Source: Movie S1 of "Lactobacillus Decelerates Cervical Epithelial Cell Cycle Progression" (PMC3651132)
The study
The authors culture ME-180 cells, an epithelial-like carcinoma cell line from the human cervix, alone or with one of three Lactobacillus strains from healthy people (L. rhamnosus, L. reuteri or L. crispatus), and ask whether the bacteria affect the host cell cycle.

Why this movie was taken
It is the control, ME-180 cells alone with no bacteria added; companion movies show cells with each strain. Cells were grown overnight to a non-confluent layer in a poly-D-lysine-coated glass-bottom dish, washed once and kept at 37°C in 5% CO2 on an inverted microscope. Single panel, differential interference contrast (DIC), 20× objective, no fluorescent marker or stain, so grey levels report optical relief only. One image every 10 minutes for 16 hours (97 frames); the clock at lower right reads hours:minutes, 00:00 to 16:00 h. There is no scale bar in the frames shown and no pixel size is stated.

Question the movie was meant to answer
How do ME-180 cells without bacteria behave over 16 hours, and when and how often do individual cells complete division?

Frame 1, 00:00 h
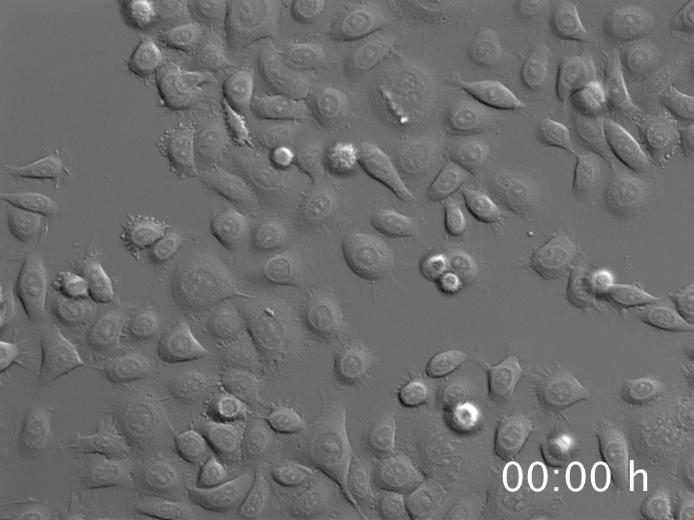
These ME-180 cells are cervical carcinoma cells that still behave partly like an epithelium, gripping the poly-D-lysine-coated glass and holding neighbours in loose sheets. A cycling cell of this kind normally spends most of its time spread flat while it grows and copies its DNA. It then loosens its adhesions, stiffens its actin cortex and rounds up, giving the spindle room to separate the chromosomes before cytokinesis and respreading. Without bacteria, this population sets the baseline pace of division against which the Lactobacillus cultures can be judged.

Most cells are now in interphase: they lie flat, and many show an intact nucleus with distinct nucleoli, structures that disassemble in mitosis. The sheet is still open, so cells at its margins have free glass to move into, and many extend fine processes that could be exploratory filopodia or retraction fibres left by a withdrawing edge. Size varies widely, from compact spindles to very broad, thin cells, as is common in carcinoma lines.

A minority are rounded and tall, giving strong DIC relief. Some may be in mitosis, but those with knobbly surfaces, or perched on neighbours, could equally be blebbing, dying or poorly attached. Only their next steps, splitting in two, respreading or breaking up, will tell.

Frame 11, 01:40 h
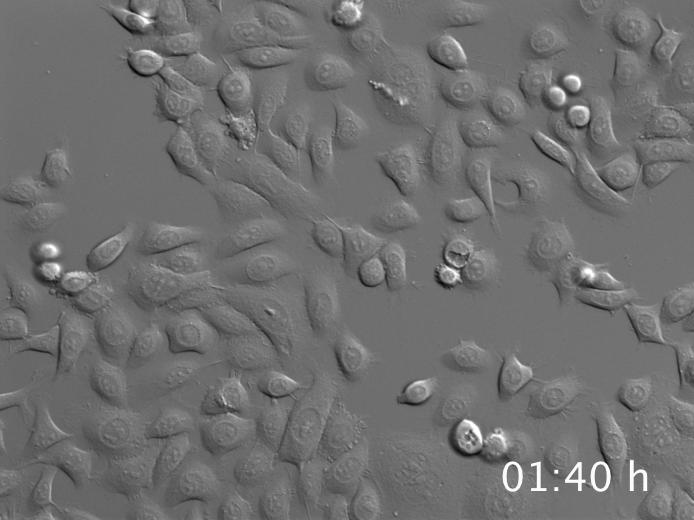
The population is cycling actively, and several rounded cells have now declared themselves mitotic. The clearest is a broad interphase cell at the central sheet margin: it was rounded by 00:50, had cleaved by 01:20, and its daughters are already flattening side by side. Rounding to cleavage thus took roughly half an hour, consistent with a spindle checkpoint satisfied promptly. Two more rounded cells, one by the left-hand group and one in the upper-right cluster, split between 01:20 and 01:40, and their daughters are still tall.

The knobbly cell in the upper sheet appears to have become a pair by 00:20 that later respread, so a knobbly surface did not mean death there; cortical blebbing is common around cytokinesis.

Other round cells have not divided. The upper member of the central trio has enlarged around an internal cavity, and the large round cell of the lower group also shows internal pits, suggesting vacuolation, degeneration or perhaps an engulfed neighbour. The trio's knobbly member also stays single, while its third is a flat interphase cell. Meanwhile the flat cells crawl, elongate and swap neighbours, so division proceeds within a loose, motile sheet.

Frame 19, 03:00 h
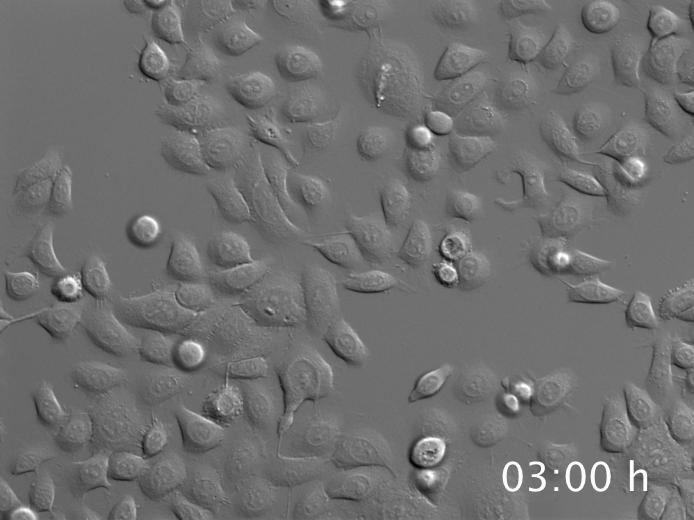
Cells keep entering mitosis one at a time, each on its own schedule, as expected of an unsynchronised population. In the lower group, an angular, attached cell pulls in between 02:10 and 02:20, stays a smooth sphere to 02:50, then is two tall, blebbing daughters by 03:00. A cell in the upper sheet is quicker: flat at 02:10, tall and oval by 02:20, a sphere at 02:30 and 02:40 and two daughters by 02:50. Roughly 20 to 50 minutes from rounding to cleavage fits the earlier example. Three other cells have rounded smoothly, two in the left-hand sheet and one in the upper-right cluster, but have not cleaved; the earliest has been round since about 02:20. The upper-right daughters from 01:40 largely flattened within about 40 minutes, rebuilding adhesions.

Rounding alone does not prove mitosis: the small spindle-shaped cell beside the lower group rounded by 01:50 and respread by 02:50 still single, probably a transient loss of adhesion or a contraction. The cavity-bearing and knobbly members of the central trio remain round and undivided beside their flat neighbour, which favours degeneration or engulfment over normal mitosis.

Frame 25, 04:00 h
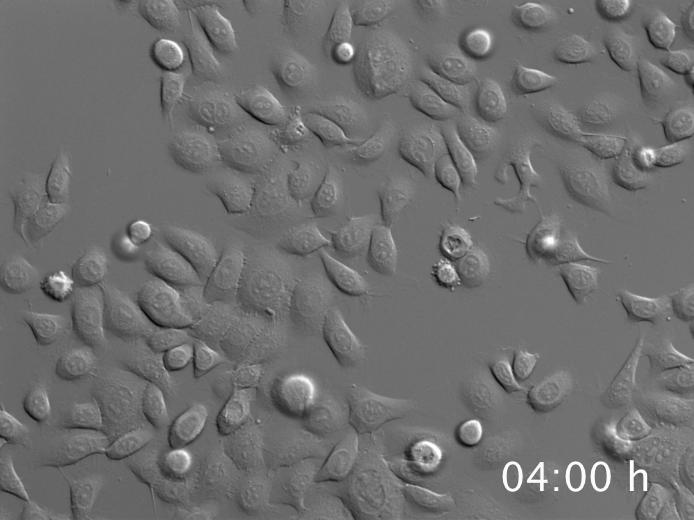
All three cells left rounded at 03:00 have now divided, confirming that they were in mitosis. The lower one in the left-hand sheet cleaves by 03:10, the upper-right one appears split by 03:20 to 03:30, and the upper left-hand one stays a single sphere to 03:30 and is two by 03:40. Respreading is slower than cleavage: the 03:10 daughters, and the earlier lower-group pair, are only partly flat with visible nuclei by 04:00, as adhesions and nuclear envelopes presumably re-form.

New cells round up to replace them. A very broad cell retracts its tail and becomes an outsized sphere by 03:20, still undivided 40 minutes later; its volume suggests extra genome copies, which could prolong spindle assembly.

By contrast, a blebbing cell beside it smooths and respreads singly, so its blebs were reversible, not apoptotic. The small spindle-shaped cell rounds a second time without cleaving yet. The central trio remains unchanged, further against normal mitosis.

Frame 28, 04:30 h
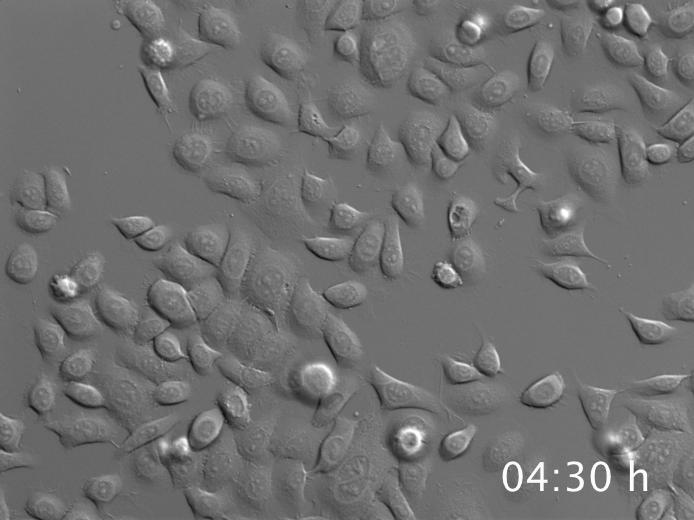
Mitosis continues to turn over cell by cell. The sphere at the lower edge of the left-hand sheet stays single to 04:10 and is two blebbing daughters by 04:20. The upper-centre sphere becomes irregular at 04:20 and looks split by 04:30. A third, at the upper right, blebs before appearing as two. Blebbing at this stage fits high cortical tension as the contractile ring closes. It is not decisive, though: the rounded cell at the upper-left margin has blebbed since 04:10 without visibly splitting.

The upper left-hand daughters, separated at 03:40, go from two spheres at 04:10 to flat, tapered cells with nuclei by 04:30, so most of their respreading takes about 20 minutes once it begins.

The small spindle-shaped cell respreads singly again, making its repeated rounding a reversible contraction rather than mitosis. The outsized sphere is still undivided after about 70 minutes, consistent with delayed mitosis or arrest. The cavity-bearing trio cell elongates, so it retains some adhesion and is not simply a static, dying cell.

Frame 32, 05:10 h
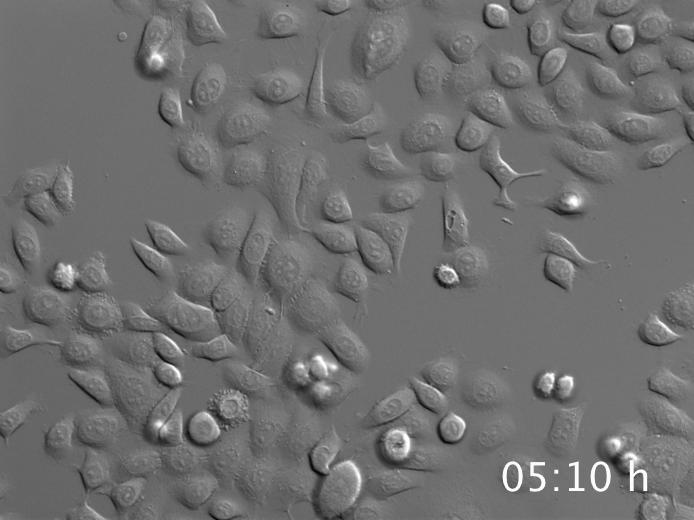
The outsized cell finally leaves its prolonged rounded state, and apparently not by ordinary two-way division. It is a single smooth sphere through 05:00, then a cluster of at least three, probably four, tall lobes by 05:10, about 110 minutes after rounding. This favours delayed mitosis over permanent arrest and suggests multipolar cleavage: extra centrosomes, common in polyploid carcinoma cells, could build several spindle poles and place several furrows. Apoptotic fragmentation or violent blebbing remains possible until the lobes respread or break up.

By contrast, an isolated cell at the right of the lower group rounds by 04:40, stays single to 05:00 and is two daughters by 05:10, matching the usual roughly 30-minute pace. The 04:20 left-hand daughters have meanwhile largely flattened.

A second very broad cell at the lower edge, flat at 05:00, contracts into a huge ovoid within 10 minutes, possibly entering mitosis. Near the left-hand sheet, a cell withdraws into a spiky fringe but keeps a visible nucleus, so retraction rather than division is likelier.

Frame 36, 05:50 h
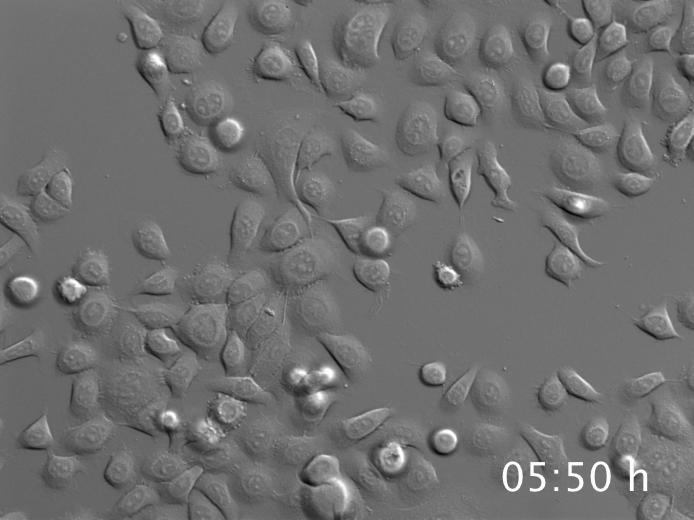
Mitotic entry continues, now in several separate cells. A central cell, flat at 05:20, is a smooth sphere by 05:30; one at the upper-left margin follows by 05:40, and another near the left-hand cluster rounds between 05:40 and 05:50. Their abrupt pull-in fits cortical stiffening as adhesions release, but none has cleaved, so mitosis is still unproven. The 05:10 daughters right of the lower group complete the cycle: still tall at 05:20, they are spreading by 05:30 and flat by 05:50.

The upper-left marginal cell that began blebbing at 04:10 appears as two lobes by 05:20, about 90 minutes after rounding. Its blebbing therefore seems to belong to a slow mitosis rather than to death.

The multi-lobed outsized cell keeps three or four smooth, tall lobes for 40 minutes without shedding fragments. That favours multipolar cleavage over apoptosis, though failure to respread leaves both possible. The second giant stays contracted without a convincing split.

Beside the spiky-fringed cell, a smooth sphere begins to roughen at 05:20, is covered in blebs by 05:30 and is an irregular mass by 05:50, with no clear daughter pair. Death is possible, perhaps after failed mitosis, but earlier blebbing here proved reversible.

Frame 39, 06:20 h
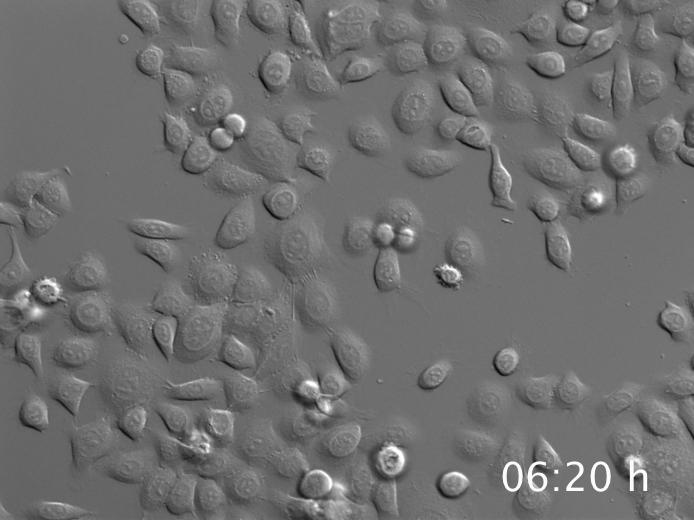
Two of the three cells left rounded at 05:50 now prove mitotic. A sphere at the upper-left margin is still single at 06:00 and two daughters by 06:10; the central cell elongates at 06:10 and is cleaved by 06:20. Both took roughly 30 to 50 minutes from rounding, the usual pace here. Nearby, the pair from the marginal cell that blebbed for so long flattens by 06:10 into two nucleated cells joined by a narrow neck, so prolonged blebbing did not prevent division. The left-hand cell has become irregular by 06:20, perhaps beginning to cleave. Another cell, in the right-hand sheet, rounds by 06:00 but has not divided.

The multi-lobed giant now strengthens the case for multipolar cleavage: one lobe flattens and shows what looks like a nucleus, and thin strands join the lobes, possibly intercellular bridges. At least one product is therefore re-adhering rather than fragmenting, although multipolar daughters often inherit unbalanced chromosome sets. The second giant roughens at 06:10 and loses its single outline by 06:20. The smooth sphere above it is a separate neighbour, an angular cell with a nucleus until 06:10, so it may be entering mitosis on its own.

The spiky-fringed cell respreads as a single cell; its blebbing neighbour remains an irregular mass.

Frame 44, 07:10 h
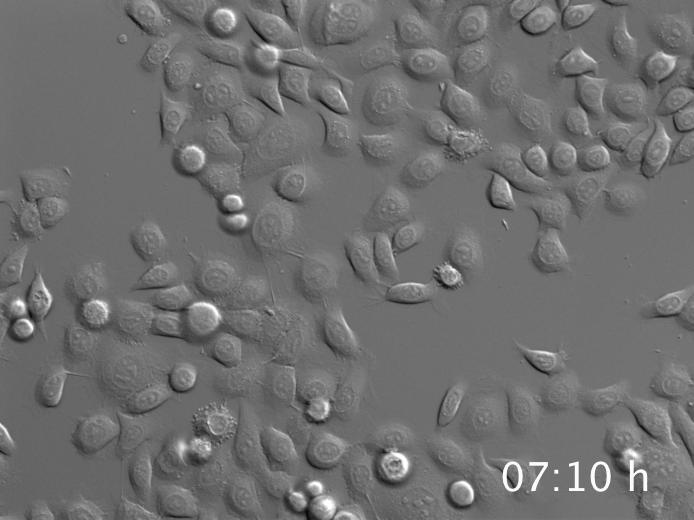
Mitotic entry picks up: at least five separate cells round between 06:40 and 07:10. These are three near the upper-left margin, a broad cell in the left-hand sheet that passes through a tall, triangular stage at 07:00, and its roughened neighbour. None has cleaved, and with so few cells the clustering may be chance rather than synchrony.

Several divisions finish meanwhile. The right-hand sphere constricts at 06:30 and is two daughters by 06:40, which flatten within about 20 minutes. The left-hand cell that was irregular at 06:20 is two lobes by 06:50, and another left-hand cell rounds at 06:30 and cleaves by 07:10. The central daughters respread unevenly, one ahead of its sister, so re-adhesion is controlled cell by cell.

Most of the first giant's lobes have flattened, leaving one tall, which further supports multipolar cleavage. The second giant becomes at least two large, tall lobes by 06:30, partly outside the field. The neighbour that rounded above it divides separately at about 07:00, so the two small spheres there are its daughters, not fragments of the giant. The far-left blebbing cell smooths and respreads singly, with small internal cavities, while two cells retract into spiky fringes with nuclei intact, one of them the cell that had just respread.

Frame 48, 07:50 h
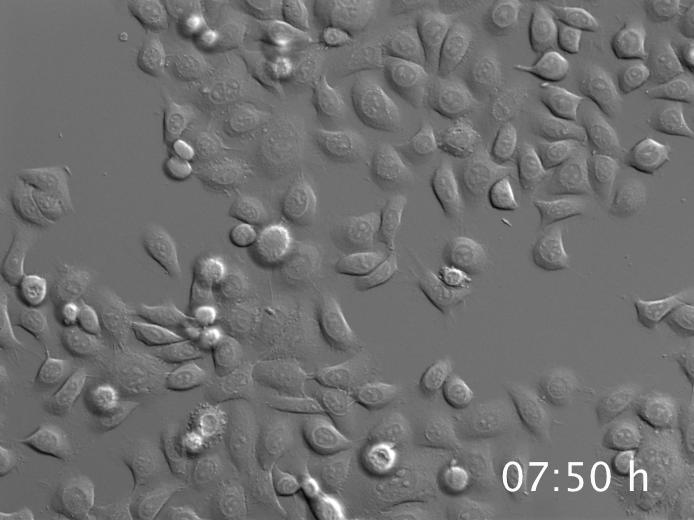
All five cells that had rounded by 07:10 now complete cytokinesis, so that cluster was a genuine wave of mitoses, though possibly a chance one. One upper-left marginal cell appears split by 07:20 and the other two by 07:40. The roughened left-hand cell elongates at 07:30 and is two by 07:40. Its broad neighbour stays single to 07:40, then forms two tall daughters by 07:50, with a small extra lobe that could be a bleb or a third product.

Three more cells enter the rounded state: a left-hand cell that first retracts to a spiky fringe, a lower-left cell, and a very broad central cell that becomes an oval, then a sphere, within about 20 minutes. None has cleaved.

The far-left cell, spindle-shaped at 07:10, blebs violently at 07:20, then stays compact with internal cavities, suggesting early death more than mitosis, though recovery remains possible. The upper spiky-fringed cell is respreading singly. Beside the second giant, one daughter of the separately dividing neighbour flattens and shows a nucleus, while the giant's own lobes stay tall at the edge of the field, so their fate is still open.

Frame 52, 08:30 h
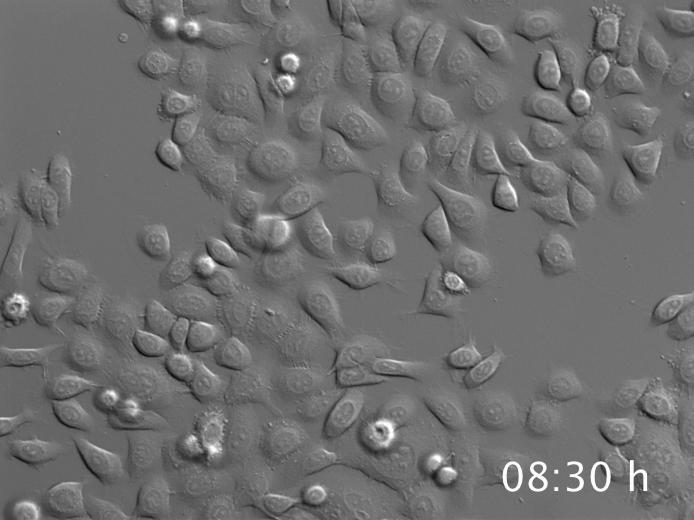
The three cells left rounded at 07:50 have entered cytokinesis. The left-hand and lower-left cells each become two by 08:10. The very broad central cell stays a sphere to 08:20 and shows a straight cleft between two halves at 08:30; unlike the first giant, it seems to divide two ways at near-normal pace, so size alone need not delay mitosis. The broad left-hand cell that cleaved at 07:50 did so three ways: its small extra lobe persists and by 08:30 is a small, separate cell beside two larger sisters, so it was a product rather than a bleb.

The small cell of the lower group, which rounded and respread earlier, elongates by 08:20 and is two by 08:30. It had looked round for more than three hours apart from brief tapering and blebbing, and smooth since 07:00, so reversible rounding did not exclude later mitosis.

Respreading varies more than cleavage: the left-margin and left-hand daughters flatten, while two upper-left pairs remain tall about 50 minutes or more after splitting. The last visible lobe of the second giant flattens by 08:10 around a large nucleus, favouring survival over fragmentation.

The far-left cell respreads as a spindle by 08:10, then contracts and blebs again by 08:30, so early death now looks less likely.

Fine rungs sharpen between flat central cells, probably junction-anchored bridges exposed as neighbours pull apart.

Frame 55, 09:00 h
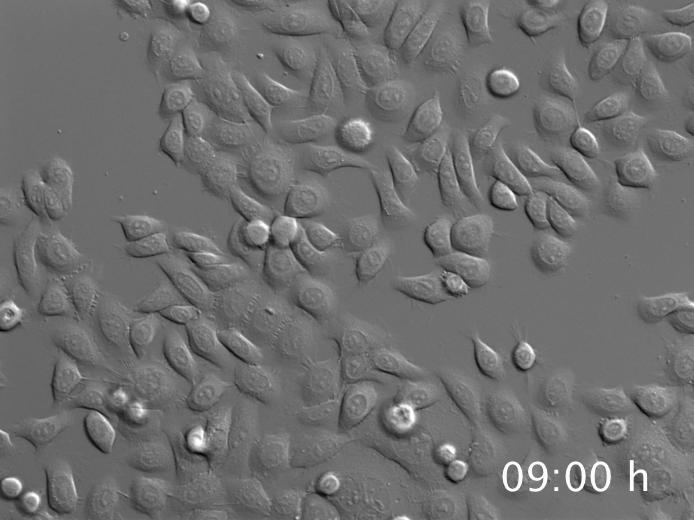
Both giant and ordinary cells finish cleaving on schedule, which confirms two-way division of the very broad central cell: the cleft seen at 08:30 becomes two separate spheres by 08:40, still tall at 09:00. The lower-left corner sphere becomes irregular at 08:40 and is two daughters by 08:50.

Two upper-sheet cells take their place as possible mitoses. One rounds by 08:40 and is still single at 09:00; the other is flat at 08:40, pulls in by 08:50 and is a sphere by 09:00, its fuzzy rim probably retraction fibres anchoring it. A lower-right cell also rounds, but its knobbly surface leaves its fate open.

One of the long-delayed upper-left pairs flattens between 08:40 and 09:00 while the other stays tall, so the delay seems to lie in starting to respread. The upper-right spiky cell loses its fringe undivided, another reversible retraction.

The rungs between flat central cells persist at two borders, consistent with stable junctional tethers, perhaps desmosomal.

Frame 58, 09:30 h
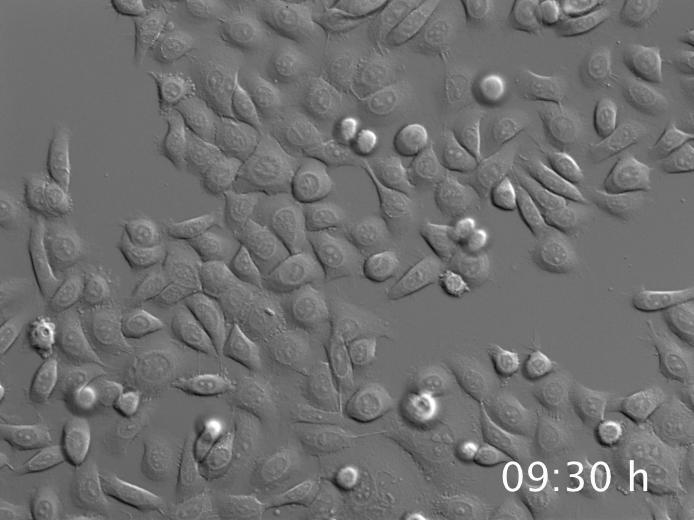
Divisions keep to the usual pace, and the fuzzy-rimmed upper-sheet sphere now proves mitotic: it turns irregular at 09:20 and is two daughters by 09:30. Its neighbour, round since 08:40, is still single. A broad cell in the island beside the knobbly cell goes faster, from flat at 09:00 to a sphere by 09:10 and a cluster of two or perhaps three lobes by 09:30. The close timing suggests prompt spindle assembly, but the possible third lobe leaves a bleb or multipolar split open. A left-hand cell by 09:10 and an upper-sheet cell by 09:30 have rounded without cleaving.

The tall pair in the central sheet flattens almost entirely between 09:00 and 09:10, so respreading is quick once triggered. In the lower pair, one daughter spreads while its sister stays tall.

The far-left cell rounds again and blebs violently by 09:30; repeated recovery argues for unstable cortical contractility over steady death, though late death remains possible. The bridging rungs largely fade, so they look more transient than I suggested.

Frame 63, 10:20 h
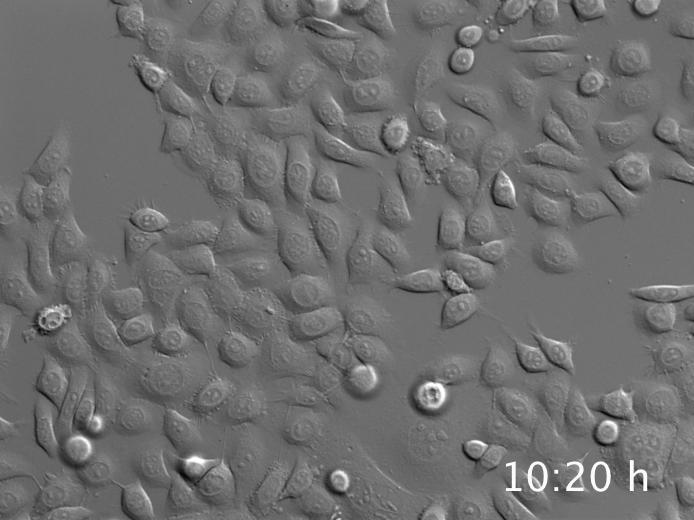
Cells keep cleaving and respreading. The upper-sheet sphere round since 08:40 finally becomes two daughters by 09:40, about an hour after rounding, yet both remain tall at 10:20. The neighbouring pair that cleaved by 09:30 is largely flat by 10:00. The left-hand cell that rounded by 09:10 appears as two by 10:10, and one daughter tapers first. The broad island cell resolves into two main daughters that flatten by 10:20, so its possible third lobe was more likely a bleb than a multipolar product.

Two attached cells, one lower-left and one lower-central, compact at about 09:50 and are smooth spheres by 10:00. They probably are entering mitosis, but remain single after about 20 minutes.

The upper-sheet cell that rounded at 09:30 loosens by 09:40 without dividing, stays compact, and at 10:20 shows a spiky fringe and visible nucleus. That could be reversible contraction or a hesitant approach to mitosis. Beside it, a cell becomes granular and bleb-edged between 10:10 and 10:20, perhaps dying.

The far-left cell smooths around persistent cavities from 09:50 to 10:10, then blebs again: its cortex still cycles between states, without real respreading this time. The island's knobbly cell shrinks into a dark, granular body, now favouring death.

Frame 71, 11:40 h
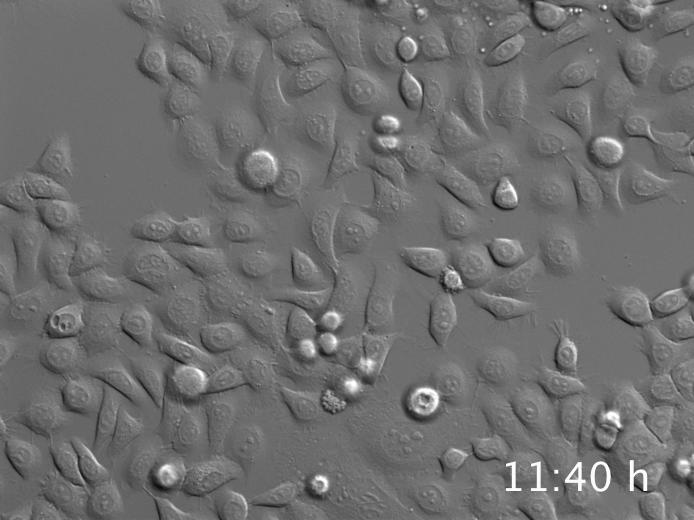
Mitosis keeps turning over: both spheres left at 10:20 cleave by 10:30. Just above the lower-central pair, two touching cells divide in turn. The upper one is a sphere by 10:40 and two by 11:00, while its neighbour rounds by 11:00 and is two by 11:30. They could be sisters still nearly in step, though their origin is unknown.

The upper-sheet cell that loosened and showed a spiky fringe becomes a smooth sphere by 10:50 and two daughters by 11:40, so retraction can precede mitosis. The granular, bleb-edged cell beside it smooths into an ordinary flat cell by about 10:50, so it was not dying. A right-hand cell that blebs at 10:50 likewise lengthens again undivided by 11:40.

Three broad cells, one each in the left, upper-left and right sheets, have rounded without cleaving; the left one has been round for 40 minutes. Re-adhesion still lags, with the 10:30 lower-central daughters tall after 70 minutes.

Beside them, a small attached cell collapses into a cluster of blebs by 11:30, probably apoptosis. The far-left cell smooths and blebs again, still alternating.

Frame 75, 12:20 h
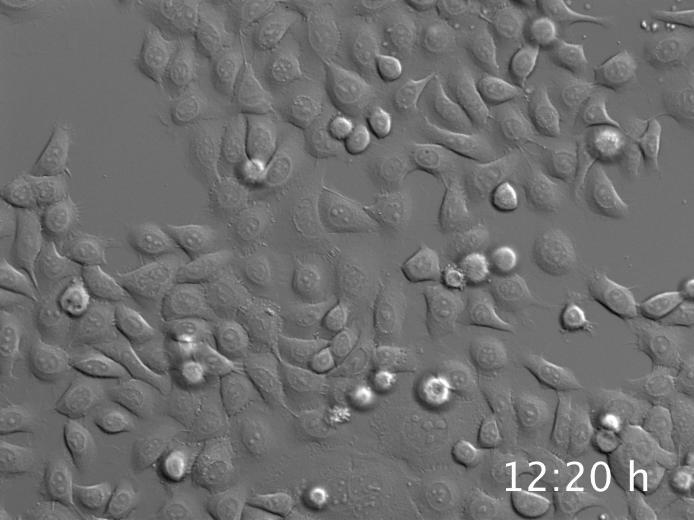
Mitosis continues at an uneven pace. The upper-left broad cell is a single sphere at 11:40, constricted by 11:50 and two daughters by 12:00; the upper one is flat by 12:20 while its sister stays tall, so re-adhesion is again timed cell by cell. The left broad cell holds one sphere to 12:00 and appears cleaved by 12:10, at least 70 minutes after rounding, perhaps because its spindle took longer to satisfy the checkpoint. The right-hand one blebs from 11:50 without visibly splitting.

Beside the dead-looking island body, two attached cells round in succession, at 12:10 and 12:20. An upper-right cell and the right-hand cell that had lengthened also round, the latter with a spiky fringe; none has cleaved.

The upper-sheet daughters remain tall; the third cell now beside them is a contracting spindle-shaped neighbour, not a third product. The daughters from the two touching cells largely flatten, yet the 10:30 pair is still tall after 110 minutes. The small cluster of blebs persists without recovery, supporting apoptosis.

